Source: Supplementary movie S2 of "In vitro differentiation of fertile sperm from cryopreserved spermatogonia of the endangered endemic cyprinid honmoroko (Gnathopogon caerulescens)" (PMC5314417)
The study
The authors work with honmoroko (Gnathopogon caerulescens), a small endangered cyprinid fish endemic to Lake Biwa, Japan. They dissociate testes of adult and juvenile fish with collagenase, grow the cells in adherent or suspension culture at 18 °C in a medium with serum, growth factors and hormones, and test how far the germ cells develop outside the body.

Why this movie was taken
It shows the suspension culture, in which dissociated testicular cells assemble into spherical aggregates. The cells were freshly isolated (not frozen) from an adult outside the spawning season (September), and the movie was recorded on day 19 of culture. It is a single transmitted-light view with no fluorescent marker or stain; the large brownish mass is part of a cell aggregate, and the greenish area around it is culture medium. Scale bar 50 µm. The frame interval and playback speed are not stated, and no clock is printed in the frames.

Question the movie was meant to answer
What do the cells of an aggregate look like at this stage of suspension culture, and is there any movement, and where?

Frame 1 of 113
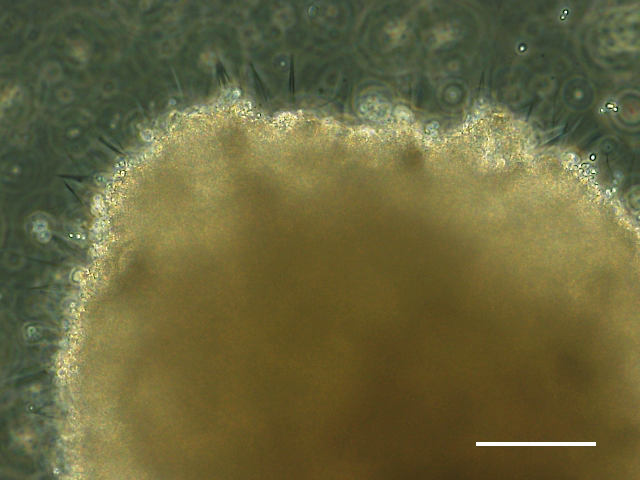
This is a reassembled piece of fish testis: dissociated germ cells and somatic cells, probably including Sertoli cells, have adhered to one another in suspension. In teleost testes, Sertoli cells enclose clones of germ cells in cysts, where spermatogonia proliferate, pass through meiosis and become spermatids that each grow a flagellum. The culture asks how much of that programme can run outside the body, starting from an adult taken out of season, when the spermatogenic stage can differ greatly from that at spawning.

By day 19 the cells are packed into a compact mass, too thick for light to resolve its interior. Only at the rim can individual cells be made out, small, round and refractile, a few micrometres across. Tapering processes project from this surface into the medium, roughly 10–25 µm long. Several of the thicker ones are bundles: separate strands rise from spaced points on the surface and meet at one outer tip. They are probably flagella of spermatids or sperm whose tails have stuck together, though somatic cilia or stiff cell protrusions remain possible. Without a stain or a starting time point, I cannot tell newly formed flagella from sperm carried over. A still frame cannot show beating; the next frames should test that.

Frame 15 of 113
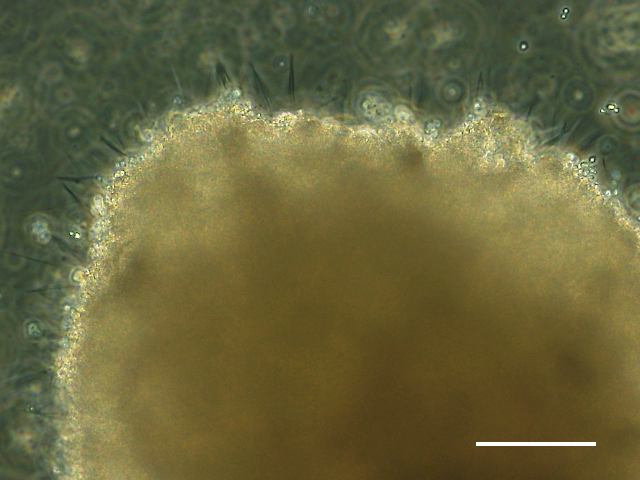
Some of the flagellum-like processes are already moving while the aggregate body holds still, so the movement comes from them rather than from drift of the whole mass. On the left flank, the upper of two paired spikes rocks from frame to frame by about 0.3 µm, usually reversing at the next frame, and the thin strand joining it to a small round cell at the rim changes shape as it does so. The lower spike swings across about 1 µm and then settles. Above the upper-right knob, two strands that meet at an outer tip open and close between frames. The tufts along the top barely change, so activity is uneven.

Repeated reversal at one anchored process, with its neighbours steady, fits a dynein-driven axoneme working against a restraint, though a springy process jostled by thermal motion is not excluded. Cyprinid sperm are held immotile by the high osmolality of seminal plasma (reported for common carp, PMC6294815), so still processes in culture medium need not be dead ones. The frame interval is not given, so no beat rate follows.

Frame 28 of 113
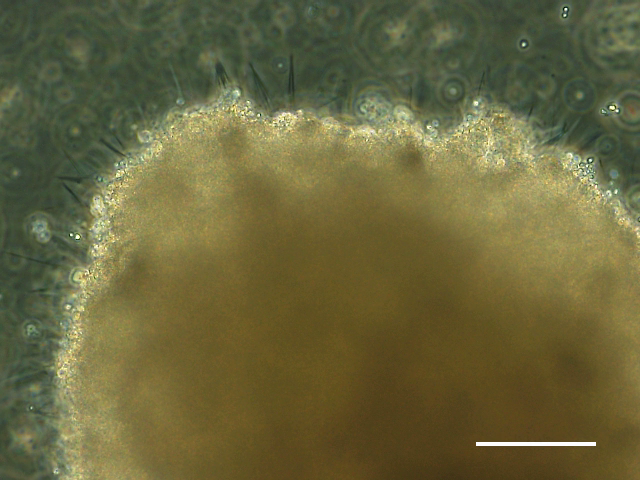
The aggregate is holding its shape and its outer cells keep their places, while a few anchored processes stay mobile. On the left flank, the upper paired spike keeps its mean angle but rocks about it by 0.3–0.4 µm per frame, so an unchanged angle does not mean a still process. Its lower partner has settled. The long process reaching furthest into the medium shifts slightly and shows more of its length. Above the small knob of cells at the upper right, the joined strands keep changing their spacing and tilt from frame to frame. None detaches or swims away, so the cells bearing them probably remain held in the outer layer.

The thick tufts along the top move no more than loose particles in the medium jitter. They may be quiescent flagella stuck side by side, as sperm can lie within a cyst, or bundles too stiff for a weak beat to bend. The rocking is much smaller than the wide beat of a free swimming sperm, as expected if the moving tail is tethered or bundled.

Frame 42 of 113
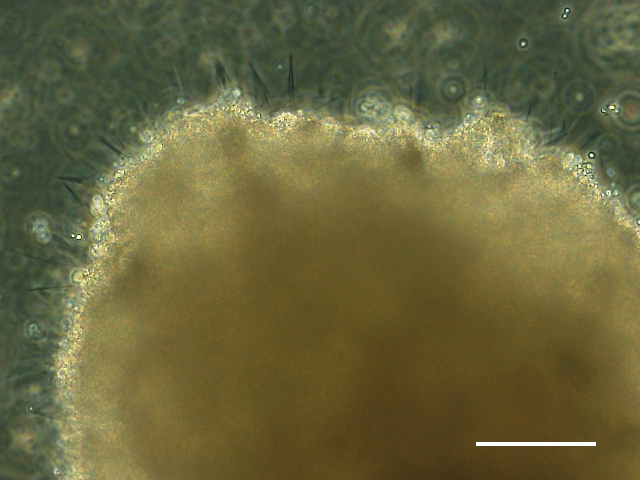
The longest process on the left flank makes the clearest active-looking movement so far. At frames 35–36 it jumps sideways by almost 2 µm, then creeps back, about halfway home by the end of the interval. The jump is larger toward the tip than near the rim, so the process pivots or bends at its anchorage. Neighbouring cells and particles do not jump with it, which argues against a flow pulse or a shift of the dish. A flagellar stroke followed by slow elastic or viscous return would look like this; release from a sticky contact is the main alternative.

The upper paired spike rocks throughout, reversing at most frames, while the lower spike and the top tufts stay put. On the right shoulder, a refractile sphere about 3 µm across shifts outward by 1–2 µm early on and then jitters in place. That size would suit a sperm head or a cell fragment on a loose tether, but I see no flagellum attached, and thermal motion could explain its jitter.

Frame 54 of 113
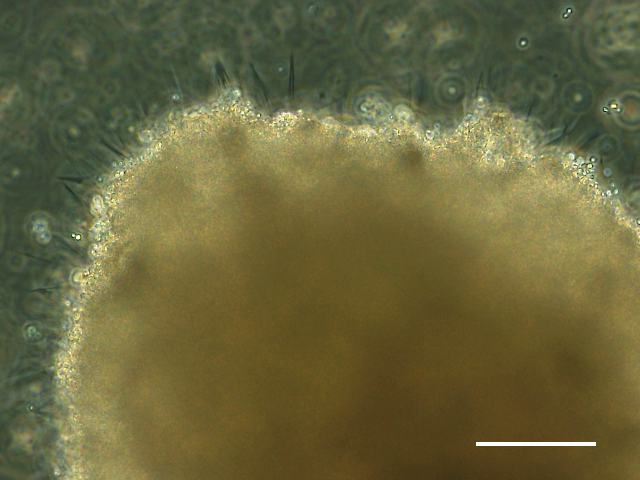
The long left-flank process repeats its abrupt movement. It has crept back to its starting line by about frame 46, rests there, and at frame 54 jumps again by about 1.5 µm in a single frame, in the same direction as before. A repeat in one direction, from the same anchorage and without movement of its neighbours, favours a stroke generated by the process itself over a chance release or local flow. The upper paired spike goes on rocking, while its lower partner and the top tufts hold still, so motility differs sharply between adjacent processes. The forked process lower on the left flank varies in outline between frames as its strands separate and overlap.

The refractile sphere on the right shoulder wobbles, moves back about a micrometre toward its cluster and dims, probably by leaving the focal plane. Another small sphere near the upper-left rim shifts by 2–3 µm. Both stay close to the surface, so loose attachment is likely, with thermal motion or stirring by nearby flagella as possible causes of the movement. No travelling flagellar wave is resolved.

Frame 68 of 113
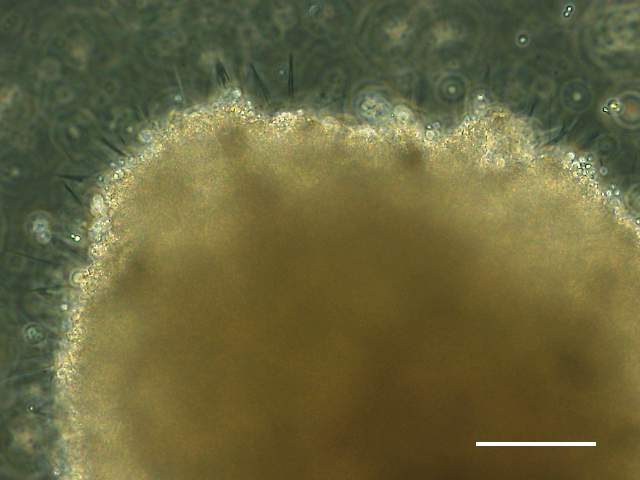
The aggregate keeps its surface cells in place and loses no flagellated cell, while its processes go on moving independently. The long left-flank process returns from its jump within about six frames. The forked process below it changes outline from one frame to the next as its strands spread and close, so it is a small flexible bundle and not one tail held in a bend. The upper paired spike rocks by about 0.4 µm per frame, while its partner scarcely moves. Above the upper-right knob, the process appears as one line in some frames and as two in the next, which suits strands moving past one another faster than the frames can follow. The top tufts stay put.

On the right shoulder, the dimming sphere fades to a faint spot, so it is drifting out of focus rather than swimming off. A larger out-of-focus cell by the lower left flank shifts by about a micrometre, and free particles move as far. Those displacements need only thermal motion or slow flow, unlike the repeated reversals of the spike. No travelling wave is resolved.

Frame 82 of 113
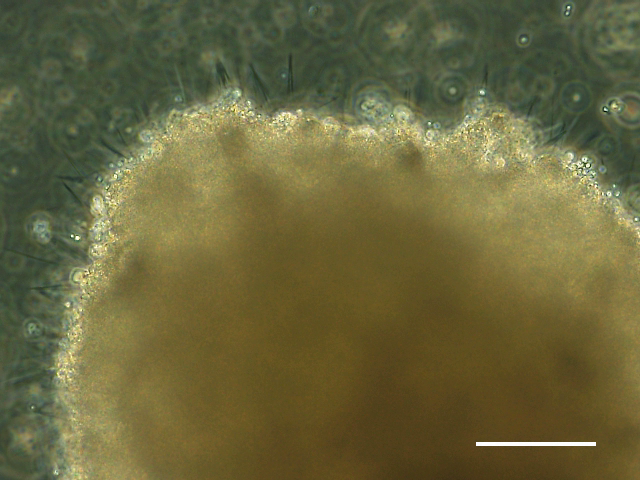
The processes remain mobile at their anchorage while the aggregate holds its shape. On the left flank, the forked process still opens and closes between frames, and looks nearly straight by the end because its strands then overlap. The upper paired spike keeps rocking by 0.3–0.4 µm per frame, while its lower partner and the top tufts stay still. Above the upper-right knob, the process switches between one line and two in successive frames, so its sharp, upright look at any one moment is a passing state. Such rapid changes fit flagella that are active but held, their tips sticking to one another.

The small refractile sphere near the base of that process moves outward by about 2 µm. It could be the head of a cell bearing one of the strands, or a loose body beside them. Near the thick top tuft, a free particle drifts about 1.5 µm the opposite way, toward the surface. One uniform flow along the rim would not readily give both, so local currents, tethers or diffusion are more likely. No travelling wave is resolved.

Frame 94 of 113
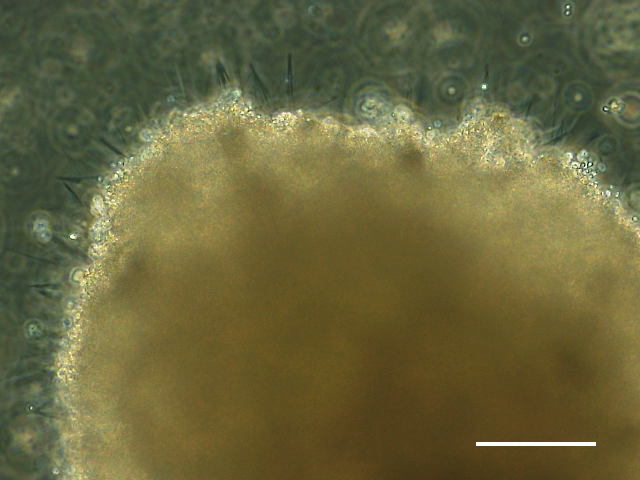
Loosely held cells now shift at two places on the rim while the anchored processes keep flexing. On the right shoulder, a pair of small spheres works free of the crowded cluster between frames 90 and 94 and moves about 2.5 µm outward, still touching it. Their neighbours jostle from frame to frame, so these are probably round germ cells, sperm heads or fragments pushed about in a loose heap. Above the upper-right knob, the refractile sphere moves outward by about 2.5 µm, mostly late, while the tip of the process beside it hardly advances. Head and tail of one cell should shift together unless the flagellum bent, so the sphere may instead be a tethered body sliding past the strands.

On the left flank, the upper paired spike rocks by nearly 0.5 µm per frame. The strands of the forked process draw apart by about a micrometre, which shows directly that it is a bundle whose members can separate. The lower paired spike and the top tufts stay still, and no cell swims away. The movement is repeated and local, but no travelling wave is resolved.

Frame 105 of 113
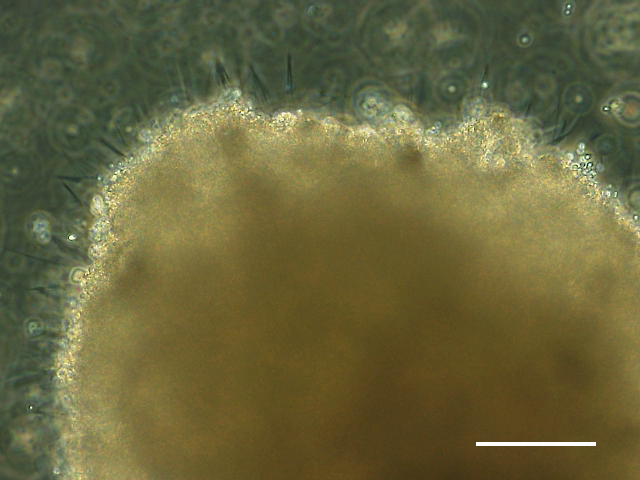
The aggregate still holds its flagellum-like processes and loose surface bodies at the rim, where local movements continue. The upper paired spike on the left flank rocks most regularly here, reversing at nine of ten successive steps, each about 0.4 µm. Free particles nearby reverse only about half the time, so this is not the wandering of a drifting body, and an active but restrained flagellum is its likeliest source. The lower paired spike and the top tufts hold their angles.

On the right shoulder, the outermost of the emerging spheres moves out by a further 3 µm or so, mostly in the first half of the interval, then holds its place. A move that stops this way suits a body on a slack tether more than a swimming sperm. Above the upper-right knob, the sphere stays within about a micrometre, while strands running past it to the outer tip switch between one line and two. Whether the sphere belongs to one of these strands remains open. Beside the thick top tuft, a free particle slides almost 3 µm toward the surface, so loose bodies here move inward as well as outward. No travelling wave is resolved.

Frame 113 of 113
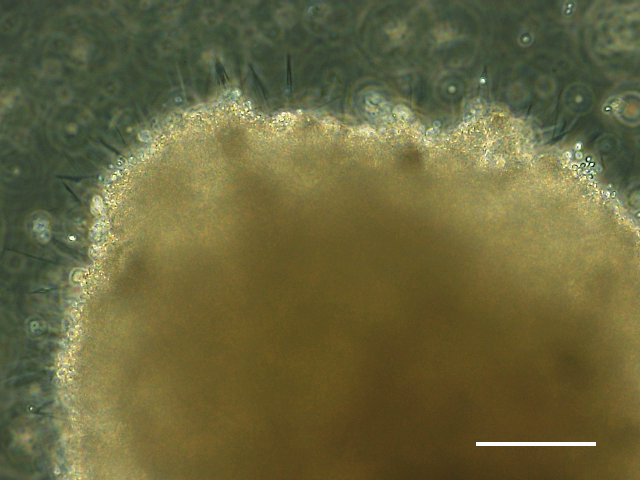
The aggregate ends the movie intact, with movement still limited to its flagellum-like processes and loose surface bodies. The long left-flank process makes its third abrupt jump at frame 107, about 1.8 µm in one frame and again in the same direction, and returns by about frame 111. Three one-way jumps with slow returns, none shared by neighbours, are the best sign in this movie of a process generating its own strokes, though repeated sticking and release could imitate them. The upper paired spike still rocks, while its partner and the top tufts stay put.

Above the upper-right knob, the small sphere creeps outward by another 2 µm while the tip of the neighbouring strands stays nearly still. The gap between them shrinks, which makes the sphere more probably a tethered body passing along the strands than their cell's head. On the right shoulder, the outermost sphere shifts sideways by just over a micrometre, so its earlier hold was only a pause. The movie therefore shows flagellum-like structures on day 19, some of them moving repeatedly while anchored, but no resolved travelling wave. It cannot show whether they formed in culture.

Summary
In fish testis, Sertoli cells enclose germ-cell clones in cysts, where spermatogonia pass through meiosis and become flagellated sperm. Here, dissociated testicular cells have re-adhered into an aggregate more than 200 µm across, probably containing both germ and somatic cells. With no clock or frame interval, times can be given only as frame numbers.

From frame 1, small round cells line the rim, and processes roughly 10–25 µm long project into the medium. Several are bundles whose strands rise separately from the surface and meet at one outer tip. They are probably flagella of spermatids or sperm held in the outer layer. Through frame 113 the aggregate stays intact and its thick top tufts stay still. Other processes move throughout: the upper of two paired left-flank spikes rocks by 0.3–0.5 µm per frame, reversing at about three steps in four, and strands above the upper-right knob open and close between frames. The longest left-flank process jumps 1.5–2 µm sideways at frames 35–36, 54 and 107, always in the same direction, and creeps back. Small spheres emerge from the right-shoulder cluster after frame 90, and one above the knob moves outward. No process-bearing cell is seen swimming away.

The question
The movie answers most of it. It clearly shows the form of the aggregate: a compact, optically dense mass bordered by small round cells and flagellum-like processes, single or bundled (frame 1 onward). There is movement, confined to the rim and nearby loose bodies: the rocking left-flank spike (frames 1–113), the jumping long process (frames 35–36, 54 and 107), the forked left-flank bundle, the strands and sphere above the knob, and the right-shoulder cluster. Neighbouring processes can be still while one moves, so shaking, flow or focus drift of the whole field cannot be the cause. This favours active but tethered flagella for at least the rocking spike and the jumping process. It is not proof, because no travelling wave is resolved and the frames may undersample a faster beat. The interior is too thick to judge. Whether the flagella formed in culture is also undetermined.

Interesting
First, the tails point into the medium and many share a tip. The outer surface may act like a cyst or tubule lumen, with the tails of one clone staying together, or carried-over sperm may have stuck there head-first with their tails entangled. The orientation is clear, its cause uncertain. Staining acetylated tubulin, DNA, a Sertoli marker and basement membrane in sections would help, as would EdU labelling early in culture to identify flagellated cells descended from cells that replicated DNA in vitro.

Second, activity is patchy: one paired spike rocks while its partner, a few micrometres away, is nearly still. Bundling, maturity or cell death could each silence a flagellum. In common carp, the osmolality of seminal plasma holds sperm immotile (PMC6294815), so the medium may also restrain them. High-speed imaging before and after dilution with water, with a viability dye and a dynein inhibitor, would separate these.

Third, the sphere above the knob moves roughly 10 µm outward between frames 28 and 113, while a free particle beside the thick top tuft moves about as far toward the surface. The outward path therefore does not need active transport; a tether, local currents or diffusion could give both. Tracer beads with fast imaging would map any flow.

